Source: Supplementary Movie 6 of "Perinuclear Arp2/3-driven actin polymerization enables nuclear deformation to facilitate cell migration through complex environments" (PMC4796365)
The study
The authors film mouse bone-marrow-derived dendritic cells (DCs) moving through narrow microfabricated channels, collagen gels and tissue, and test which parts of the cytoskeleton matter when the nucleus has to fit through small gaps.

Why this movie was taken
It looks at DCs in real tissue instead of artificial channels. Immature DCs from LifeAct-GFP mice (green, F-actin), with DNA stained by Hoechst (shown in red), were placed on the peeled ventral sheet of a mouse ear and left for 1 h, then filmed live on an inverted confocal microscope at 37 °C. Lymphatic vessels are labelled with anti-LYVE-1 (blue). No drug or gene knockdown is mentioned. A title card comes first, then the main view, then a zoom on a single cell, then a rotated 3D view of that cell inside a box with a grid. The clock is in minutes:seconds and reads 47:00 in the last frame; the frame interval is not stated. Scale bar in the last view 5 µm; check the bar in each section.

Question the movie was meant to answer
How are F-actin and the nucleus distributed and shaped in DCs migrating through tissue?

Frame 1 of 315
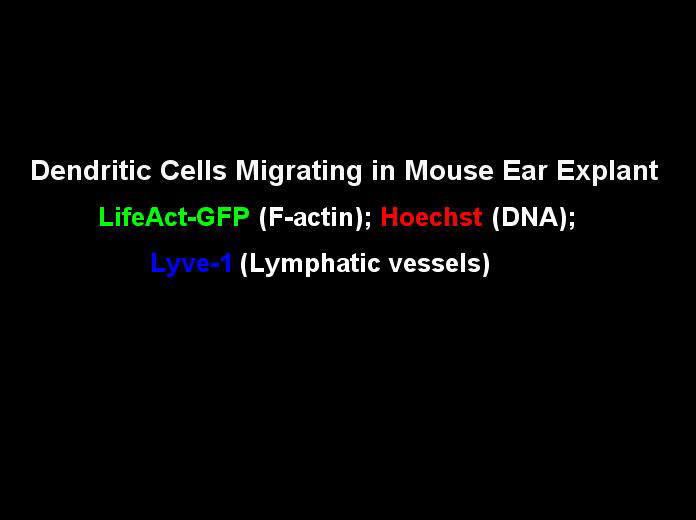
The system is the immature dendritic cell, a sentinel that patrols skin by crawling through dermal collagen and sampling antigen; once matured by danger signals, it follows CCL21 into lymphatic vessels and on to the lymph node. In other work, dendritic cells in confinement move with little adhesion, using actin polymerisation and myosin II contraction to deform and flow through existing gaps rather than digesting a path. The nucleus, the largest and stiffest organelle, limits passage through small pores, so the cell must squeeze it or choose a wider route. Actin could help by pulling from the front, pushing from the rear, or assembling around the nucleus itself to deform it.

The peeled ear sheet restores what channels lack: irregular fibres, resident cells and LYVE-1-bearing lymphatic endothelium. LifeAct-GFP reports where filaments are dense in the added cells, Hoechst reports nuclear position and shape, and anti-LYVE-1 mainly marks lymphatics, although some skin macrophages also carry LYVE-1. With no perturbation, the movie can link actin to nuclear shape but cannot by itself prove that actin causes it.

This frame is only the title card, naming the explant and three labels. No cell is visible yet, so the dendritic cells' state remains unknown, though they have had an hour to settle in the tissue.

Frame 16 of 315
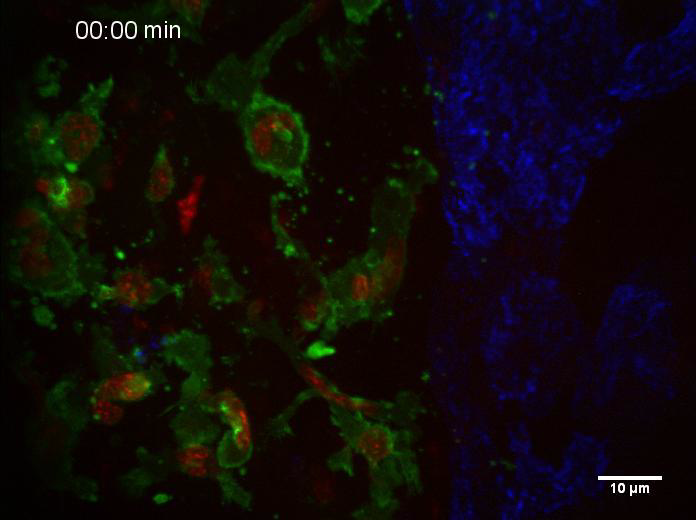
After an hour in the explant, the dendritic cells lie in the tissue beside the LYVE-1-positive lymphatic endothelium, and their varied shapes suggest that each is fitting its body to a different local gap. Most are irregular, with lobes or thin extensions, while one rounded cell carries LifeAct-GFP as a continuous cortical rim, the contractile shell that probably holds it in shape.

Their nuclei vary too. Some are rounded, but in one cell near the vessel the DNA is drawn into a strand roughly 14 µm long and 2–3 µm wide, as expected if it is threading a narrow space. Another nucleus curves around an actin-rich patch, and the rounded cell has LifeAct signal in a nuclear indentation. Actin beside bent nuclei could mean it deforms them, but could equally be a central actin pool filling a pre-existing lobe. A compact, LifeAct-negative nucleus is probably a resident or dying cell. This first time point shows no movement yet.

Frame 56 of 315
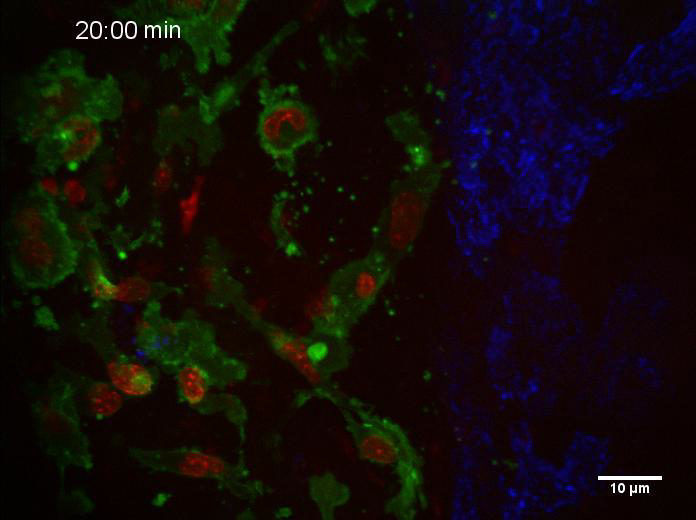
The dendritic cells are crawling by reshaping, and two nuclei move about 8–9 µm in 20 min as they partly recover from deformation. The curved nucleus advances toward its cell's broad, ruffled sheet, shortening into an oval while a tail trails behind. The threaded nucleus follows its cell's leading process away from the lymphatic, shortening from about 15 to 10 µm and thickening from 2.5 to 3.5 µm, with LifeAct signal at its leading end. While it was thinnest, little LifeAct lay along it, so a narrow nucleus does not always wear an actin sleeve. The deformation is thus partly reversible, probably because an elastic nucleus relaxes where the gap widens.

In another cell, the nucleus now tapers into a dense actin patch at the base of a new process. That fits actin squeezing or pulling the nucleus into a narrow point, although crowded cytoplasm at the neck could look similar. The rounded cell hardly travels, shifting only 2–3 µm, and keeps a horseshoe nucleus after its central actin signal fades, so a dense patch is not needed to hold that shape, unless it left the focal plane. No common drift toward the vessel appears, as expected for immature cells, which express little CCR7.

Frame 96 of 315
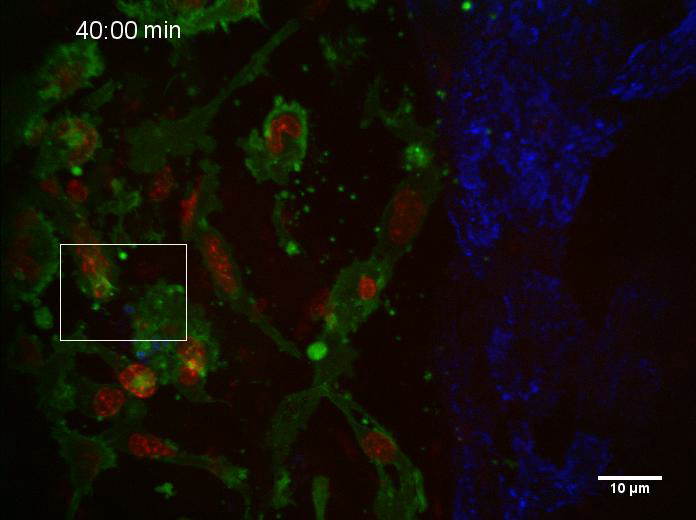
Two dendritic cells are now threading their nuclei through narrow points where F-actin is concentrated. In the boxed cell, DNA behind the dense LifeAct patch shrinks while DNA beyond it grows. By 40:00 almost the whole nucleus is through, with its trailing end still in the actin. The process behind it is still stretched out at about 34:30, then disappears under a neighbour's sheet, so its retraction is not seen. The patch stays nearly in place as the nucleus passes, so it marks the neck rather than a cap carried by the nucleus.

The second cell, whose sheet that is and whose nucleus was curved at the start, repeats this sequence. LifeAct signal gathers on the nuclear side facing the broad sheet from about 25:00, then the DNA bulges beyond it, leaving an hourglass with actin at its waist. This strengthens the idea that local, perhaps Arp2/3-driven, actin assembly deforms the nucleus, although the unlabelled matrix could impose the waist and crowd actin there.

The slender cell, whose nucleus was threaded at the start, carries it about 19 µm, roughly 1 µm/min. Its nucleus stretches again to about 15 µm near 28:00 and shortens to 10 µm by 32:00, with only modest LifeAct at its front early on and no comparable ring, so nuclear elongation does not always require one.

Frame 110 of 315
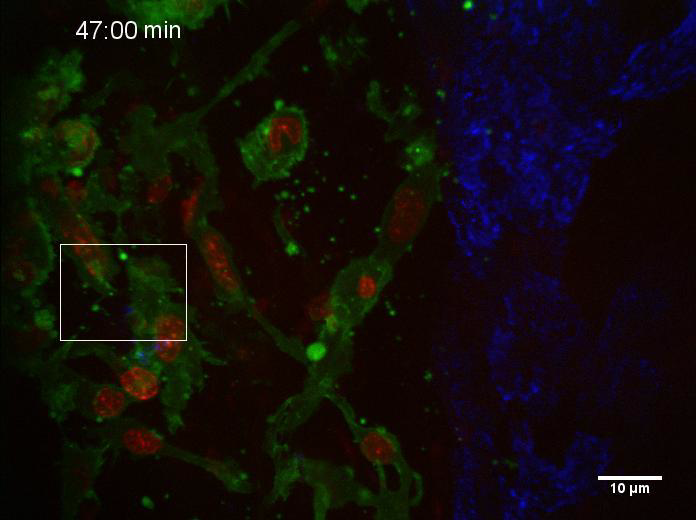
The two dendritic cells finish threading their nuclei, and the concentrated F-actin fades as the DNA clears it, so the actin accompanies passage rather than persisting afterward. In the cell with the hourglass nucleus, LifeAct signal still overlaps the waist at 42:30, lies at the rear of the DNA by 43:30 and has largely dispersed by 44:30. The nucleus becomes one broad oval, having moved about 5–6 µm toward the sheet, whose edge advances about 4–5 µm. In the boxed cell, the trailing nuclear tip draws out of its actin patch, leaving a thin cytoplasmic tail, but the nucleus stays elongated, so it probably still lies in a narrow track.

This timing favours local actin assembly, triggered by confinement and disassembled once the load is gone. Actin simply crowding into a tight neck, or leaving the focal plane, would look similar. The slender cell's nucleus has now nearly stalled, showing that migration is intermittent.

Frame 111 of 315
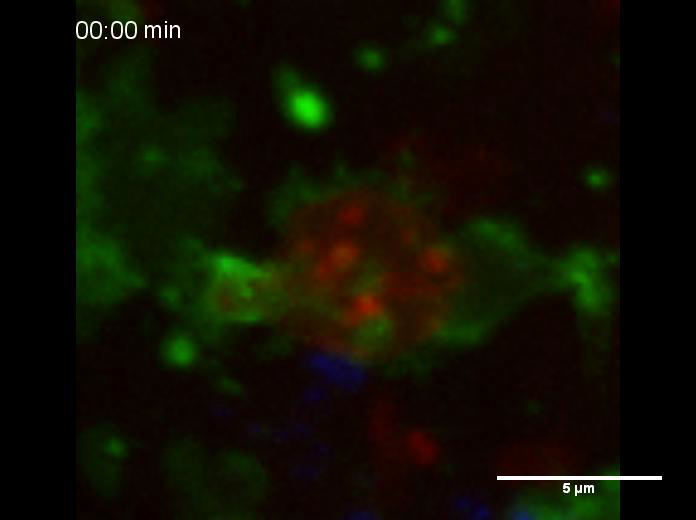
The movie returns to time zero, so the rounder nucleus here is an earlier state and not a recovery from the threading at 47:00. The enlarged dendritic cell, the boxed one, appears to be just starting passage. Most of its DNA fills a roughly 5 µm rounded body, while fainter Hoechst signal reaches into a narrow, LifeAct-rich neck about 2 µm across. F-actin is densest along both sides of that neck and weaker in its core, where the DNA lies, suggesting a collar around the nuclear tip. This flat view, whether a plane or a projection, cannot tell a ring from two flanking strands.

LifeAct is much thinner around the main nuclear body, so actin is concentrated locally rather than forming an even shell. The bright DNA foci are chromocentres, dense heterochromatin typical of mouse nuclei, and nearly all remain in the body, with only a faint spot at the tip. The neck may so far hold mostly softer, less compact chromatin, although a thin tip would also look dim. Direction and force cannot be read from this one time point.

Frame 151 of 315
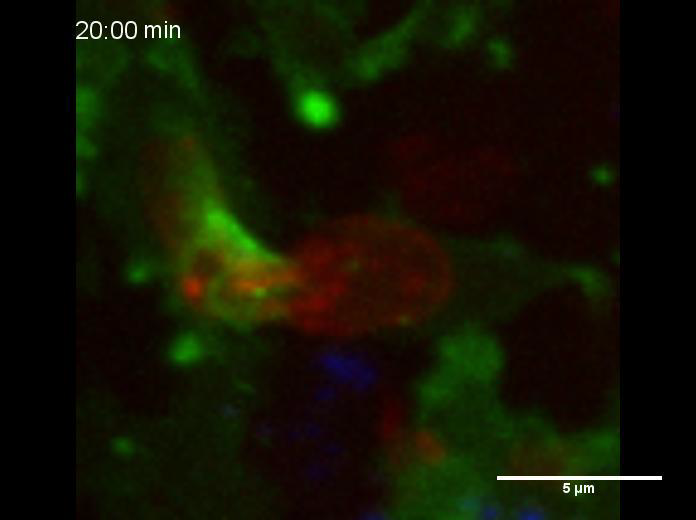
The dendritic cell is feeding its nucleus through the neck by drawing it out rather than sliding it whole. Over 20 min the DNA front advances about 5 µm around a bend, while the rear edge moves less than 1 µm and the body behind narrows from about 5 to 3.5 µm. Chromatin in the neck is pulled into streaks, and a compact Hoechst focus lies beyond it from about 13:30, so dense heterochromatin probably passes too, not only softer chromatin.

The LifeAct-rich process lengthens first, and DNA fills it afterward. F-actin becomes a strong band along the inner side of the bend, so the collar suggested earlier now looks asymmetric in this view. LifeAct signal thins around the nuclear body and at the rear, which argues against a thick rear actin cap pushing. Local actin growth probably squeezes the nucleus at the neck, but forward pulling, unlabelled myosin contraction or a matrix fibre shaping the bend could contribute.

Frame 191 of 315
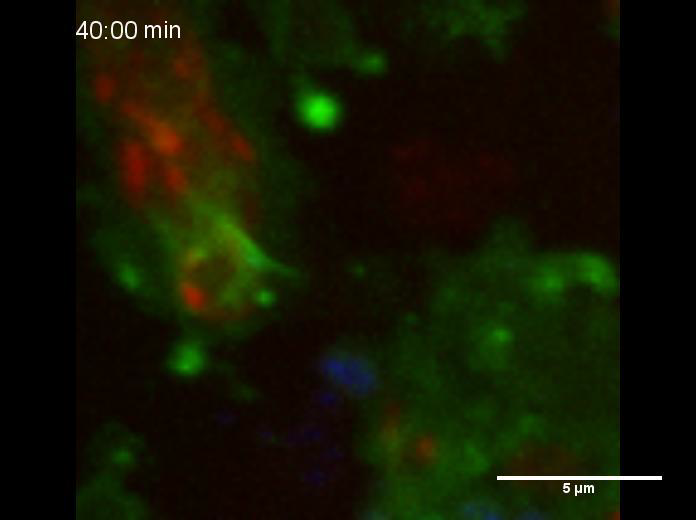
The dendritic cell gets most of its nucleus through: nuclear contents empty from the rear body past the neck, and the passage speeds up as less remains behind. The rear nuclear edge advances only about 1 µm between 20:00 and 30:00, then 4–5 µm by 40:00, fastest at the end, leaving a rounded DNA lobe about 2 µm wide still behind the neck. Ahead, the DNA spreads from a thin process into a lobe roughly 4 µm wide, so the nucleus re-expands beyond the constriction. Stored elastic strain and falling resistance probably help draw the remainder through.

Dense Hoechst foci stretch into streaks in the bend and then appear separately in the front lobe, supporting the earlier suggestion that heterochromatin passes too, while the rear body dims.

F-actin stays along the inner bend as DNA moves past, but this band thins by 40:00, when LifeAct still surrounds the trailing lobe. No strong actin cap forms behind the nucleus, though myosin is unseen. A neighbouring cell's sheet, that of the second threading cell, covers the rear tail after about 34:30, so its retraction is uncertain.

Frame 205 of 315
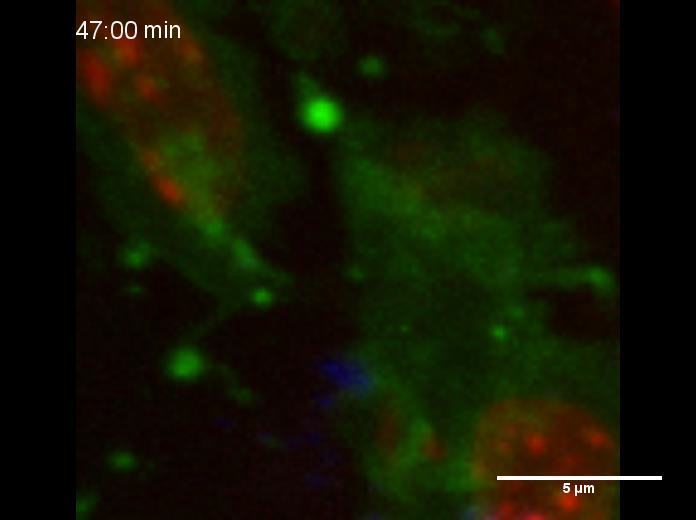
The dendritic cell now clears the last of its nucleus. The rounded DNA lobe behind the LifeAct-rich neck shrinks to 44:30 and is gone by 46:00, while a dense chromatin focus beside it travels about 3.5 µm forward, nearly half of that in the final 2.5 min. Resistance probably falls as the wide lobe empties.

The actin band stays nearly in place until 44:30, then thins into patches along a narrow cytoplasmic tail once DNA has passed. That supports transient, local assembly under load, although leaving focus could contribute. At 47:00, diffuse LifeAct overlaps the tapered nuclear rear, perhaps filling an indentation, but no dense cap forms.

The neighbouring cell, the one with the hourglass nucleus, extends its sheet in a burst after 43:30, and its nucleus enters this view by 46:00, broad and rounded, without a strong actin collar. It is not a collar-free control: it has only just left its own actin-rich waist, which lay outside this close-up.

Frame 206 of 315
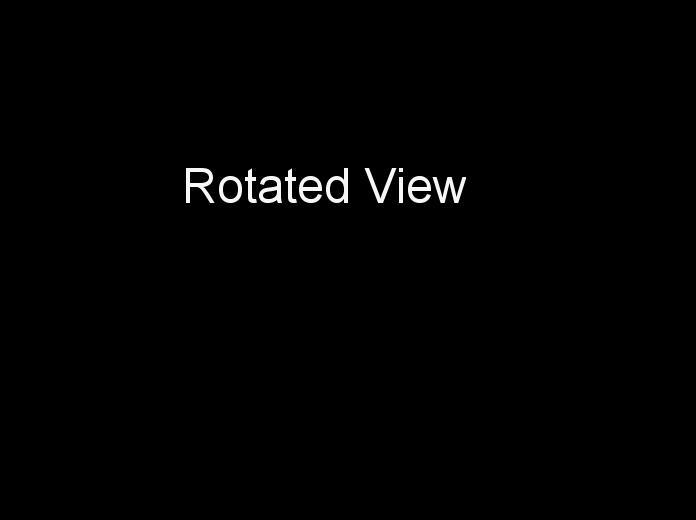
The dendritic cell does nothing new here: this frame is only a title card announcing the rotated view, so the last state we have is the tapered nucleus at 47:00, trailing a thin tail with patches of LifeAct signal.

What the rotation may help settle is how F-actin is arranged around the nucleus in depth. The flat view left three readings open for the neck: a collar enclosing the DNA, a band along one side of the bend, or actin lying above or below the nucleus and merely overlapping it. A collar would suit squeezing from all sides, whereas a one-sided band would fit actin bracing the nucleus against a fibre or pulling it round the bend. Depth could also show whether LifeAct signal that faded after passage had disassembled or just left focus. It still cannot show force, myosin or the unlabelled matrix, so cause will remain inferred.

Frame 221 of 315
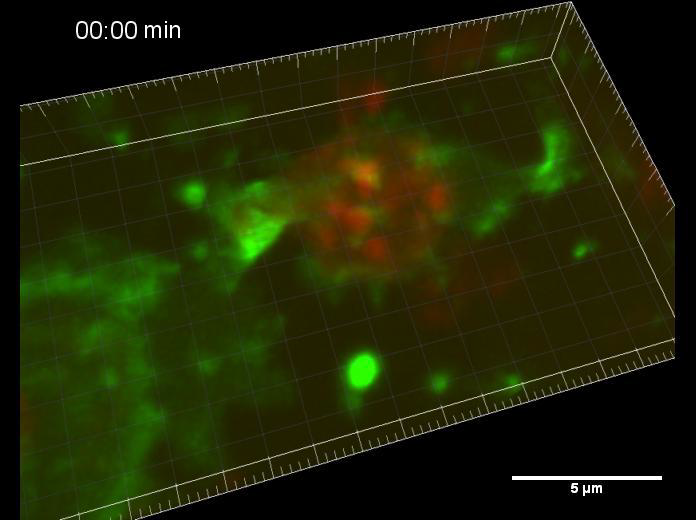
The rotated view returns to time zero, before most of the nucleus has passed, and shows the dendritic cell concentrating F-actin where its nucleus is about to narrow. The main nuclear body is still rounded, about 5 µm across, with its chromocentres spread inside it, while faint Hoechst signal reaches into the neck. There LifeAct is strongest in a wedge roughly 2 µm long on one flank, with weaker signal opposite and DNA dimly visible between them. The actin is therefore already lopsided at the start, so the later one-sided band may grow from this asymmetry rather than from a uniform collar. The cell is seen nearly face-on from its opposite side, not edge-on, so depths still overlap and a closed ring is neither shown nor excluded.

Behind the nucleus, an elongated actin patch lies about 3 µm from the DNA, linked by fainter signal. It is probably the cell's rear, where contraction could act at a distance, but it does not cap the nucleus.

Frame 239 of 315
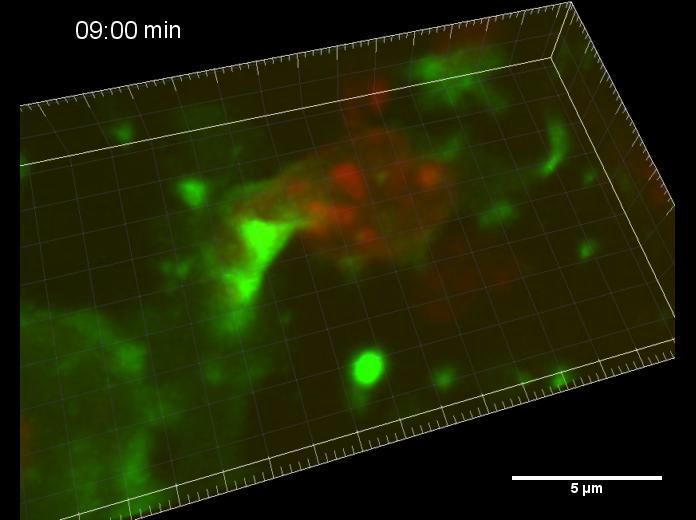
The dendritic cell builds F-actin on one side of the neck as its nucleus begins to funnel in. The LifeAct wedge lengthens from about 2 to nearly 4 µm along the inner bend, mostly early on, then brightens between 6:00 and 8:00, peaking about 40% above its earlier, fluctuating average. The opposite flank keeps only a thin rim, and faint Hoechst signal lies outside the wedge, so this view favours a one-sided band over an even collar.

The rounded nucleus becomes a teardrop while its rear edge hardly moves, and chromocentres nearest the neck shift roughly 1 µm toward it. DNA in the neck starts to increase at about 5:00 and rises fastest as the actin does, so the two are nearly simultaneous, and actin was already concentrated there at the start. Actin could be drawing or squeezing DNA in, or responding to nuclear strain and reinforcing it; actin packing against an unlabelled fibre would look similar.

Rear LifeAct signal weakens, flickers low at 7:30 and partly returns, giving little sign of steady pushing from behind. The neighbouring cell's sheet retracts about 1.5 µm, so its edge is unlikely to be pressing on the bend.

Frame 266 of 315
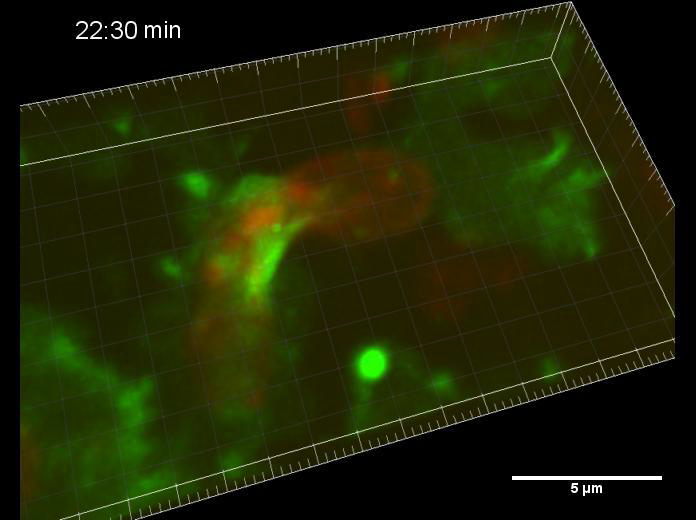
The dendritic cell is now drawing its nucleus through the neck unevenly, with diffuse DNA going ahead of dense heterochromatin. The LifeAct-bearing process lengthens first, by about 13:30, and faint Hoechst signal fills it mainly from 18:00, opening into a dim lobe nearly 3 µm wide by 22:30. A compact focus, probably a chromocentre, reaches the outer bend at 13:30–16:00 but lingers there, so stiffer chromatin seems to lag while softer chromatin flows past. Meanwhile the nuclear body slims from about 4.6 to 3 µm, yet its rear edge advances less than 1 µm, mostly in the last 2.5 min.

F-actin narrows from a wedge into a streaked band along the inner bend, then shortens and dims. A weaker LifeAct layer flanks the outer side, so DNA passes through a lopsided enclosure, probably squeezed or guided there; a closed ring remains unproven. A thin LifeAct sheet, perhaps a neighbour's, reaches the nuclear rear only after the front lobe has formed, so it did not start the passage.

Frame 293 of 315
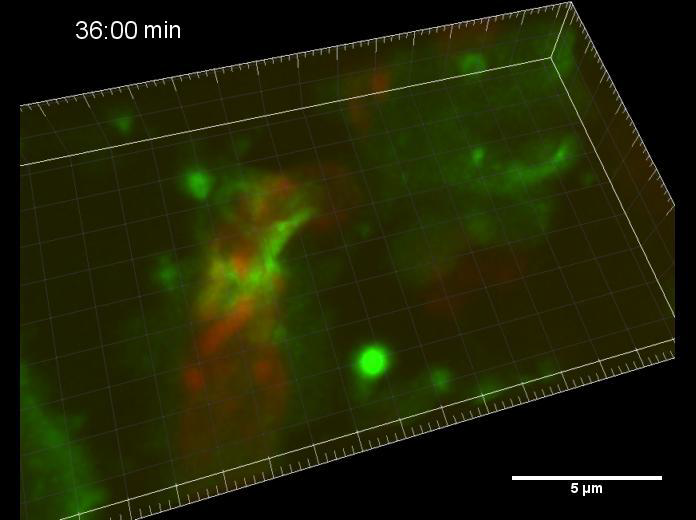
The dendritic cell now moves the bulk of its nucleus through the neck, dense heterochromatin included. The rear nuclear edge advances less than 1 µm until 31:30, then about 1.6 µm by 36:00 as the rear body dims and shrinks, while the front lobe gains DNA and widens to about 3.5 µm. This probably reflects falling resistance and elastic re-expansion ahead.

The chromocentres that lagged earlier now follow: one travels nearly 3 µm into the front lobe at a fairly steady 0.25 µm/min, and another emerges after 31:30 as a streak about 2 µm long, as if sheared while leaving the neck.

F-actin also reorganises. The inner-bend band thins, and by 34:00 LifeAct spreads across the neck, between and beside the dense foci. My one-sided band therefore describes the earlier phase only; the actin now looks more enclosing, although it could lie above or below the DNA rather than encircle it. No actin cap forms as the rear collapses, so actin-based pushing there remains unlikely, while unseen myosin could contribute.

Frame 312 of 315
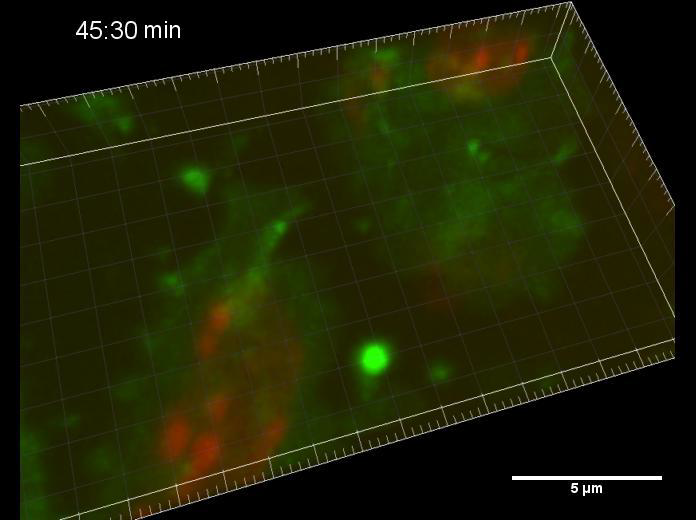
The dendritic cell finishes threading its nucleus, and the actin at the neck dwindles as the last DNA leaves. At 39:00 LifeAct flanks the rear lobe on both sides, with two chromocentres between the strands. This fits an enclosing collar at this late stage, though the view is nearly face-on and a closed ring is still not shown. The outer strand fades by 41:00, while the inner band shortens to a wedge and lasts until 44:00.

The last chromocentre moves about 3 µm between 39:00 and 45:30, passing beside that wedge. The streaked chromocentre ahead keeps pace, travelling about 4 µm over the interval and becoming rounder, so heterochromatin probably relaxes as strain is released.

By 45:30 the wedge has thinned to a tail with LifeAct patches. If this rendering gathers signal through the cell's depth, the loss more likely reflects disassembly or dispersal than leaving focus. Its timing fits actin assembled under load, perhaps helped by unseen myosin. No dense cap gathers behind the nucleus, which argues against rear actin pushing.

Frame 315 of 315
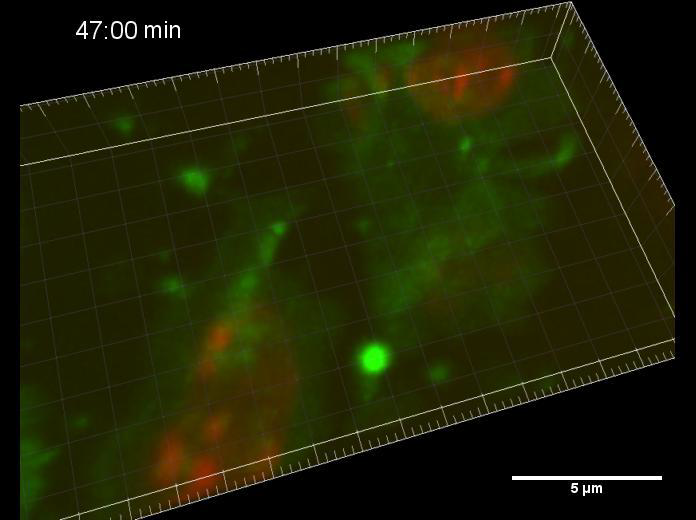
The dendritic cell now carries its freed nucleus forward largely as a unit. Its rear and front chromocentres all advance about 0.7 µm in 1.5 min with little change in spacing, whereas in the neck they moved at different rates. That fits a nucleus no longer being drawn out by a constriction.

The far end of the tail stays put, probably still held in the gap, so the tail lengthens as the nucleus leaves. LifeAct in it brightens at 46:30, then breaks into patches that remain stronger than at 46:00. A single-point rise could be new assembly, tail contraction bunching filaments, or sampling in depth. Diffuse LifeAct beside the rear chromocentre probably fills a nuclear indentation, but forms no dense cap.

The neighbouring cell's nucleus, an hourglass with actin at its waist until a few minutes ago, now advances broad and round without a collar. Within that one cell, strong actin therefore accompanied the narrowing rather than movement itself. Whether actin causes the deformation remains untested here.

